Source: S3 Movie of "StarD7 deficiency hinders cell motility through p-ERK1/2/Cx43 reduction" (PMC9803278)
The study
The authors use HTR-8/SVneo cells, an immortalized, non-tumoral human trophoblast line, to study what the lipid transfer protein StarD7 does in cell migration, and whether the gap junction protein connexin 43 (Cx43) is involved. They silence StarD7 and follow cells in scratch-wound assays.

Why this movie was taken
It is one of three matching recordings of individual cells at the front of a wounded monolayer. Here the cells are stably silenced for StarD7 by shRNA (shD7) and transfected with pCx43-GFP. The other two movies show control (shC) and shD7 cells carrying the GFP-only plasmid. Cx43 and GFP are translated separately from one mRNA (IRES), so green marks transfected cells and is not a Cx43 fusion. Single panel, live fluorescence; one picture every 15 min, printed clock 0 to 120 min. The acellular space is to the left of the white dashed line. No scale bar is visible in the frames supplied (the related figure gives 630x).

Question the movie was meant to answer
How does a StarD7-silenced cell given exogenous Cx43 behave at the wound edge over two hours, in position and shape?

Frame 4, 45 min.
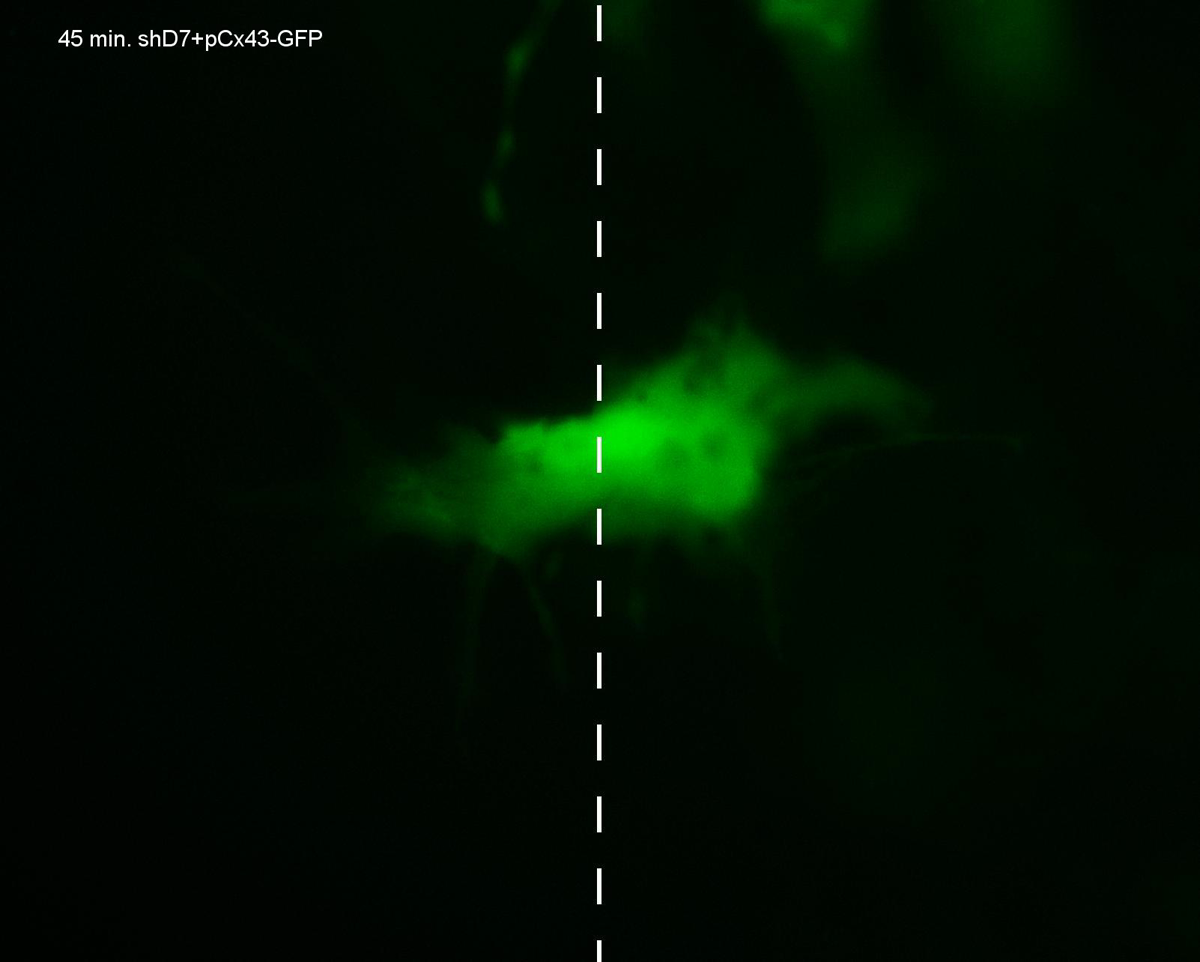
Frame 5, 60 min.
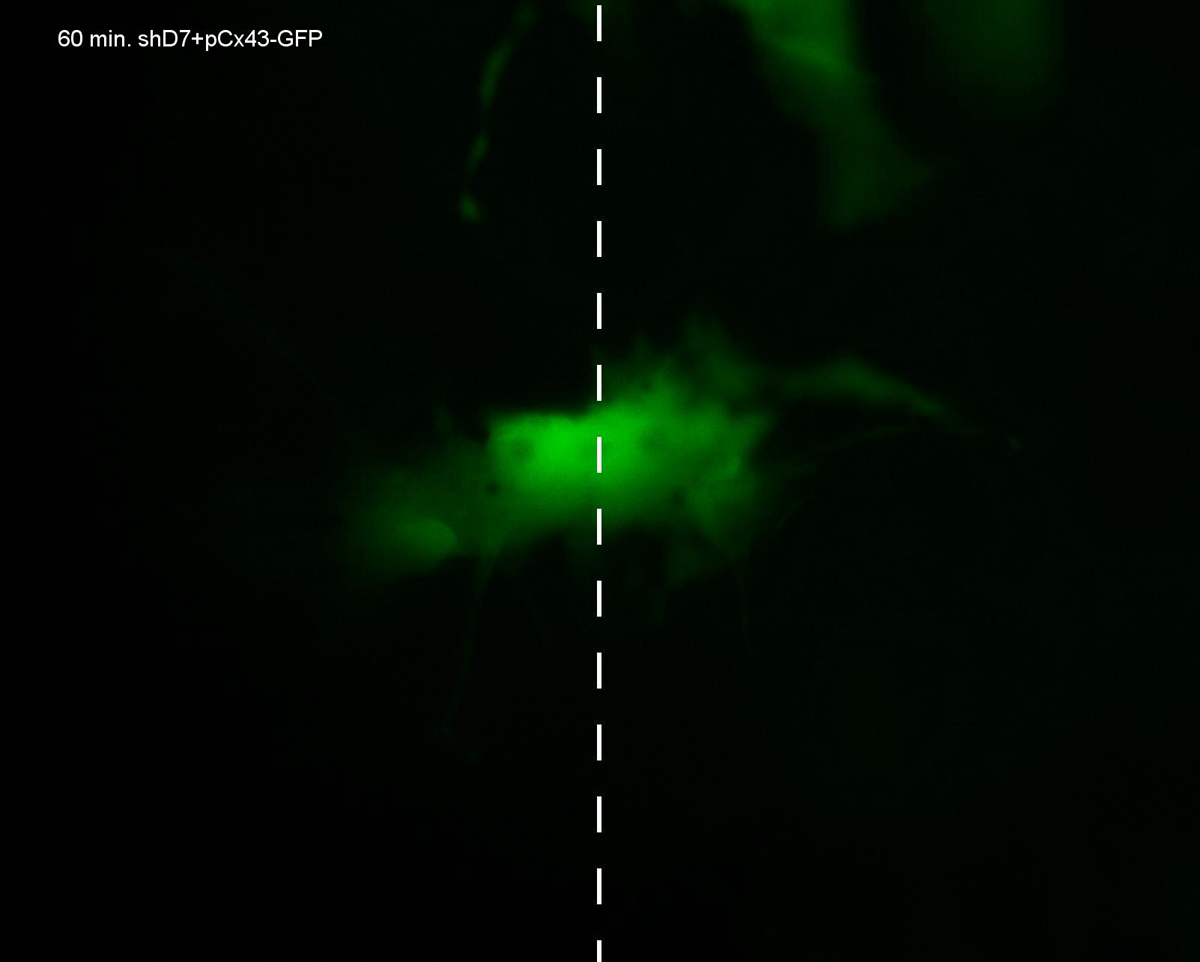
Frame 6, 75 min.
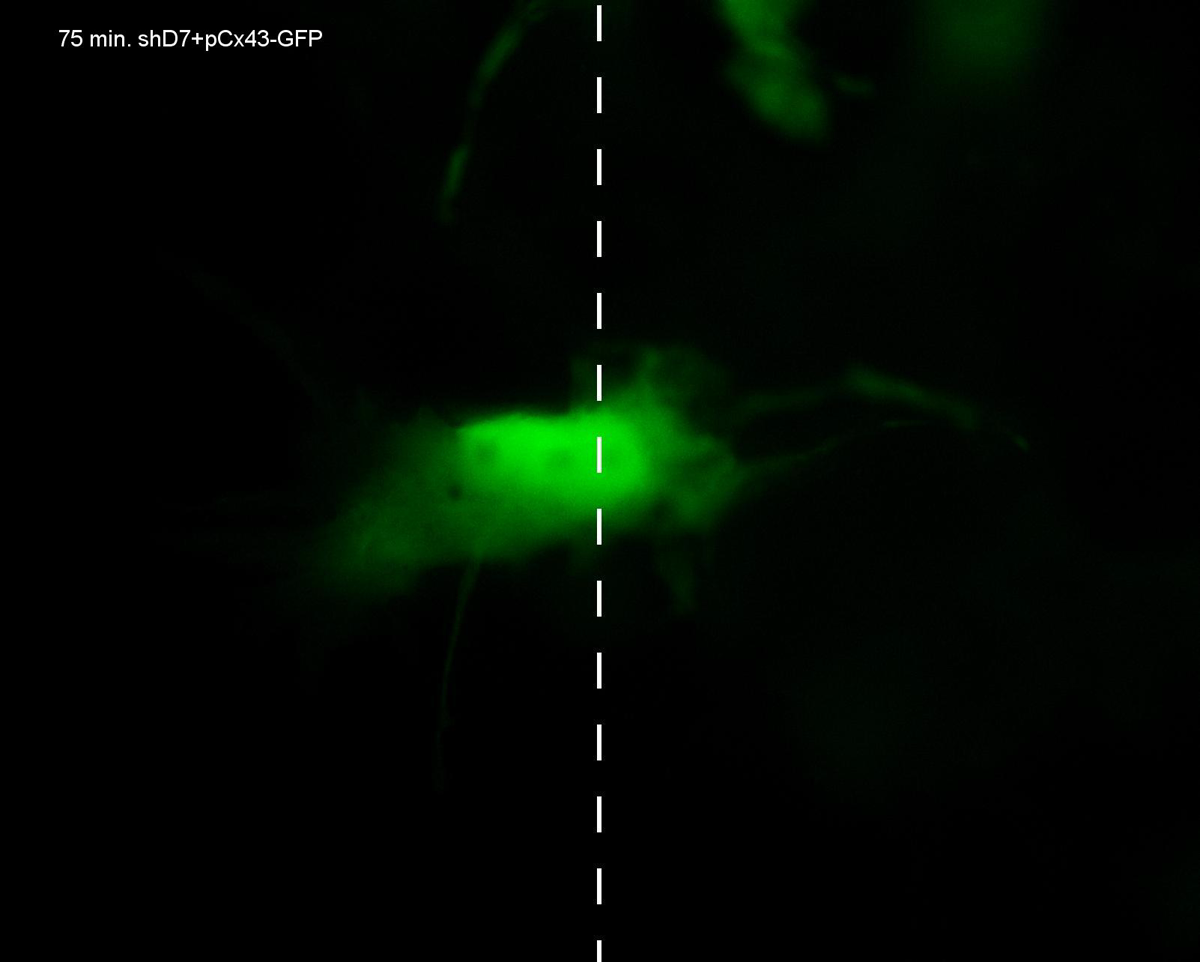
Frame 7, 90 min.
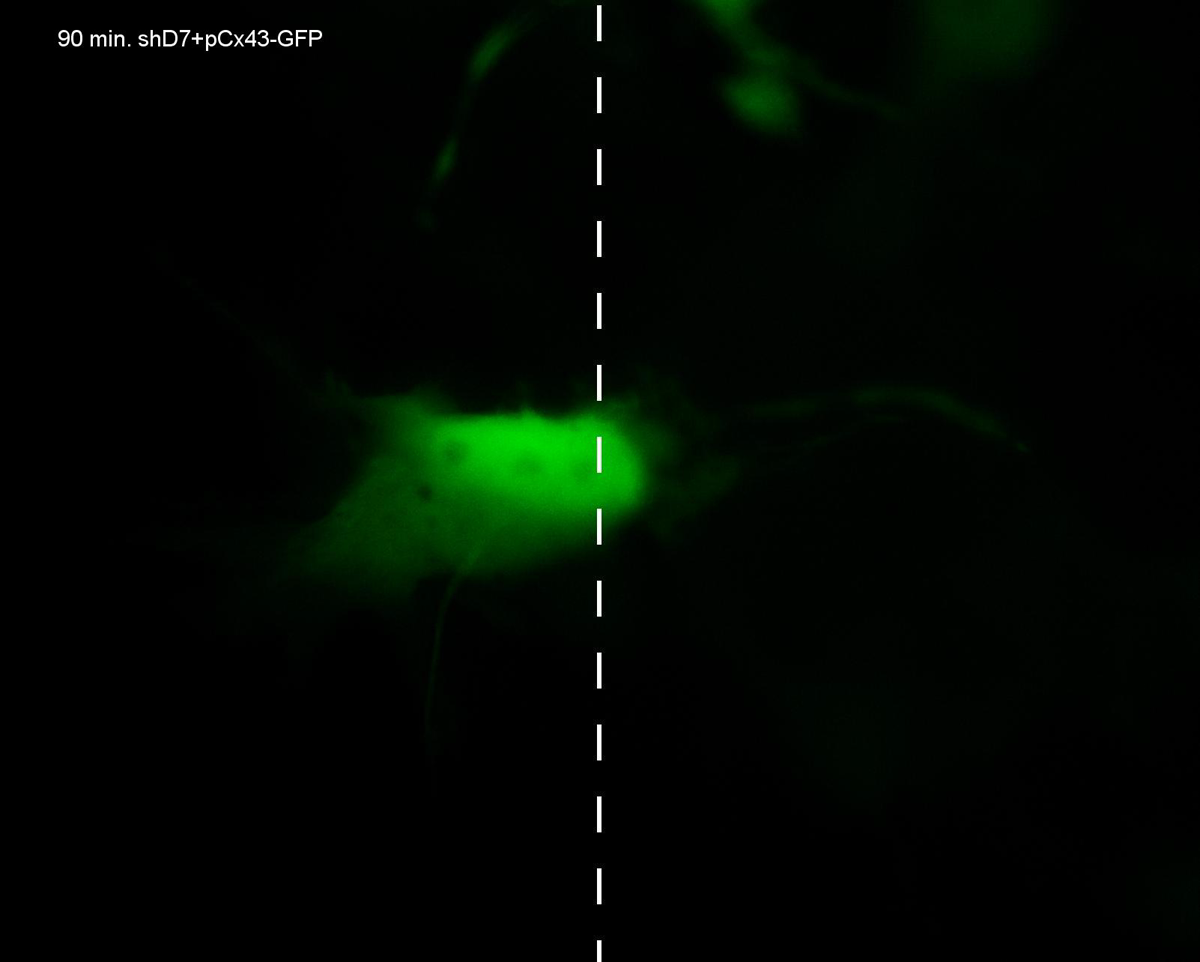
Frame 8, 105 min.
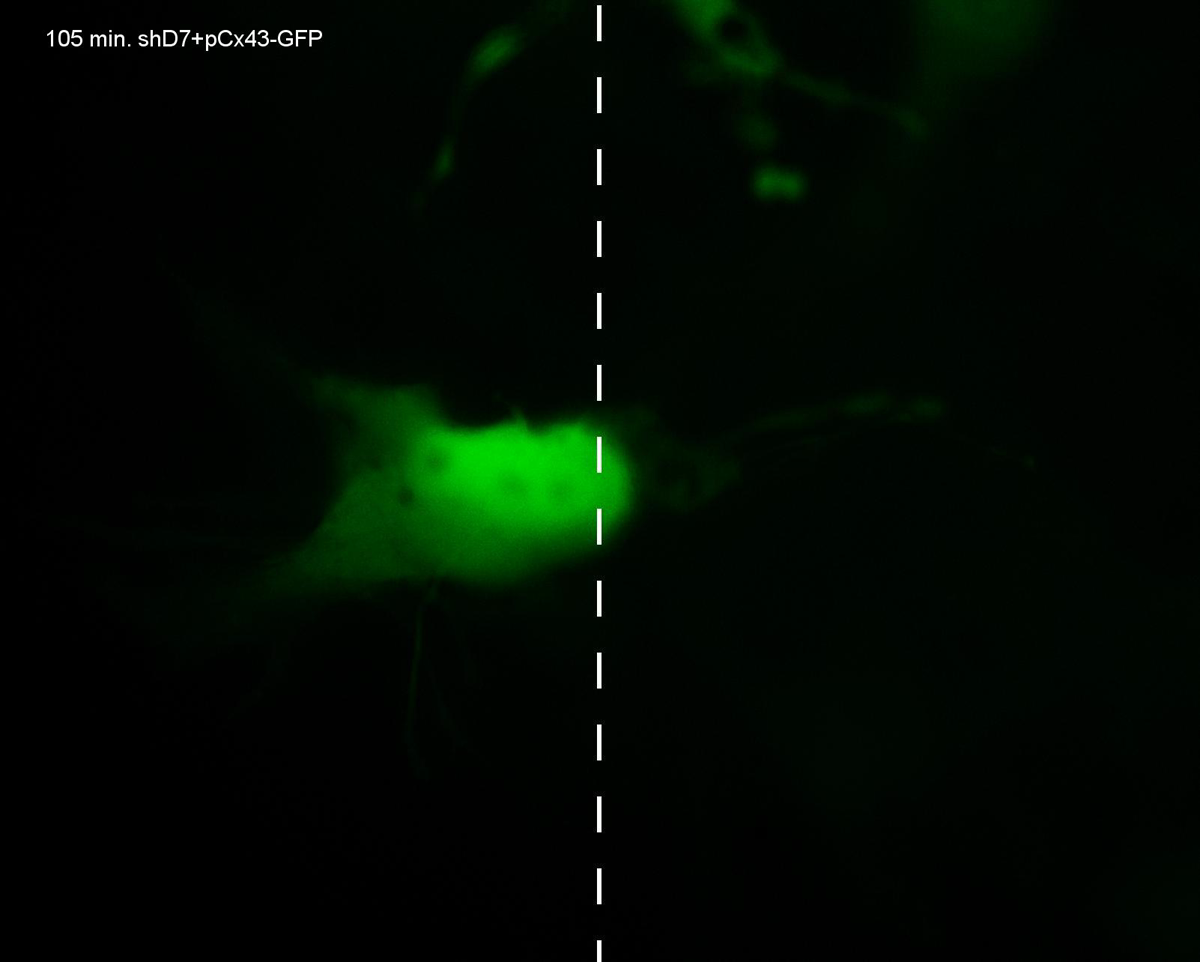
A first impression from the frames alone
Two rear routes converge on one fixed anchor, which outlasts translocation of the whole body. Seen: a thin rear process ends at nearly the same place from 0 to 120 min. Between 30 and 45 min a separate, broader GFP-filled tail appears from the upper rear of the body. By 60-75 min it reaches toward that same tip, and by 105-120 min it has drained while threads still join it to the tip. Established: in migrating cells the rear normally releases by adhesion turnover and actomyosin contraction, and a slow release leaves a long tail. Inference: one long-lived adhesion, or a junction with an unlabelled neighbour, collects rear tension, and cytoplasm is first drawn out along that line and later recovered. A retained Cx43/cadherin contact would be especially relevant here, because the cell would remain tethered to the monolayer while its body left it.

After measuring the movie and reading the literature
One cell's tail swells toward a fixed tip
In one cell that crawled forward by about a body length, the end of its thin tail stayed almost still while a thicker arm of cell material spread back along the tail for about 45 minutes and then withdrew.

One StarD7-silenced trophoblast carrying the Cx43/GFP plasmid crawls into the wound, trailing a thin process. I asked whether the tail is anchored, whether a broader arm joins it, and why. The decisive tests (adhesion and junction markers, cutting the tail, z-stacks, more rescued cells) cannot be run on these files, so the cause remains open.

What is seen is solid for this one cell. In 9 of 9 frames a tip spot stays within about 10 px scatter and exceeds matched empty boxes, while tip-to-body distance grows from 292 to 544 px. A broad GFP-filled arm, continuous with the body at 45 min, advances from x 926 to 989 by 90 min and returns to 891 by 120 min; a painted ridge was located within 5 px by the same detector. A dark gap separates the arm from the labelled neighbour, and a thread still reaches the tip at the end.

The account needs trimming. A faint blur was already there at 15-30 min. The routes merge before the tip. The measured front stops about 30 px short of it, although faint material appears to reach it. The arm does not fully drain, and the bright body has not wholly crossed the line.

On meaning, an attachment near the tip is a fair inference. The tip does not share the leftward shift of the dim neighbours after 45 min, which speaks against those particular cells as the anchor. The arm's signal rises fourfold at 30-45 min, too much for sharpening alone. Its front then moves opposite to the body, which suggests a transient rear protrusion guided by the fibre. One measurement speaks against that: from 45 min the arm narrows and its near part dims as the front advances, so passive redistribution of material is also possible. Tension is unmeasured; my straightness test failed. Cx43 and cadherin at the tip are untested.

It repeats in 0 of 2 other movies: the control cell draws its single tail in by about 250 px as it advances, and the silenced GFP-only cell does not advance and so offers no test. No genotype claim follows.

The source paper reports migration rates; the passages and figures I opened (Figs 2, 5, 7, S1) show no such tail. The nearest known work shows broad protrusions advancing along an anchored thin process, and retraction fibres fixed at integrin-rich sites are established. What is left is one clear rear example: modest, and a new case of a known kind.

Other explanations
1. Passive lag: a rear lobe filled by 45 min is stretched and its contents spread toward a fixed anchor, later reabsorbed (0.2). For: narrowing and falling proximal signal from 45 min. Against: its front moves 63 px opposite to the body, which stretching from a fixed end does not by itself give.
2. A pre-existing process above focus settles onto the fibre (0.12). For: blurred patch at 15-30 min. Against: fourfold rise of box-integrated signal at 30-45 min, though widefield light lost outside the box could account for part.
3. Junction (Cx43/cadherin) with an unlabelled neighbour holds the tip (0.08). For: the thread curves round a dim neighbour. Against: that texture moves, the tip does not. A neighbour with different motion is not excluded.
4. Overlapping labelled neighbour (0.03): dark gap and body continuity speak against it.
5. Drift, scaling or bleaching (0.02): tip-to-body length is drift-free and the front was scaled to body signal.

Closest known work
Nearest: PMC4167701 (opened). Fibroblast lamellipodia advance along an anchored filopodium toward an integrin cluster near its tip, with cyclic protrusion and retraction. Same: broad material advances along a thin anchored process. Differs: spreading edge, integrin label, faster sampling; here a rear fibre of a moving cell seen in cytosolic GFP.
PMC9786993 (opened): retraction fibres behind migrating cells carry migrasomes fixed to the dish at integrin-rich sites that receive cytosol. Same: trailing fibre, stationary bright spot. Differs: no re-entering broad arm in the passages read; the spot here is unidentified.
PMC3522597 (opened): CD82 cells keep long unretracted tails; there with impaired movement.
PMC7380942 (opened): RhoA bursts drive tail retraction; no out-and-back arm in the passages read.
PMC7463699 and PMC6155008 (abstracts only): FAK and the cell rear; Cx43 and N-cadherin in neural crest.
Left as new: only one example of a rear process going out and back along a retained tail in a trophoblast.

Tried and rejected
Thread straightness as a readout of tension: the trace crosses zero-contrast pixels and jumps routes, so rejected. Front detection at threshold 1.0 or 1.5: unstable in some frames, as listed. At 0 min the same detector gives 880 because of a separate blurred blob at the lower rear, so fronts before 45 min are not used. Whole-tail sum: high at 0 min too (170777) because body blur enters the box, so not used. Monolayer drift: imposed 20 px shift recovered as 18-19, but two windows disagree before 30 min (16 vs 37; 4 vs -11 px), so used only after 45 min. Automatic shC tip unreliable at 15-30 min. One script failed. Searches that found no closer paper: checks.

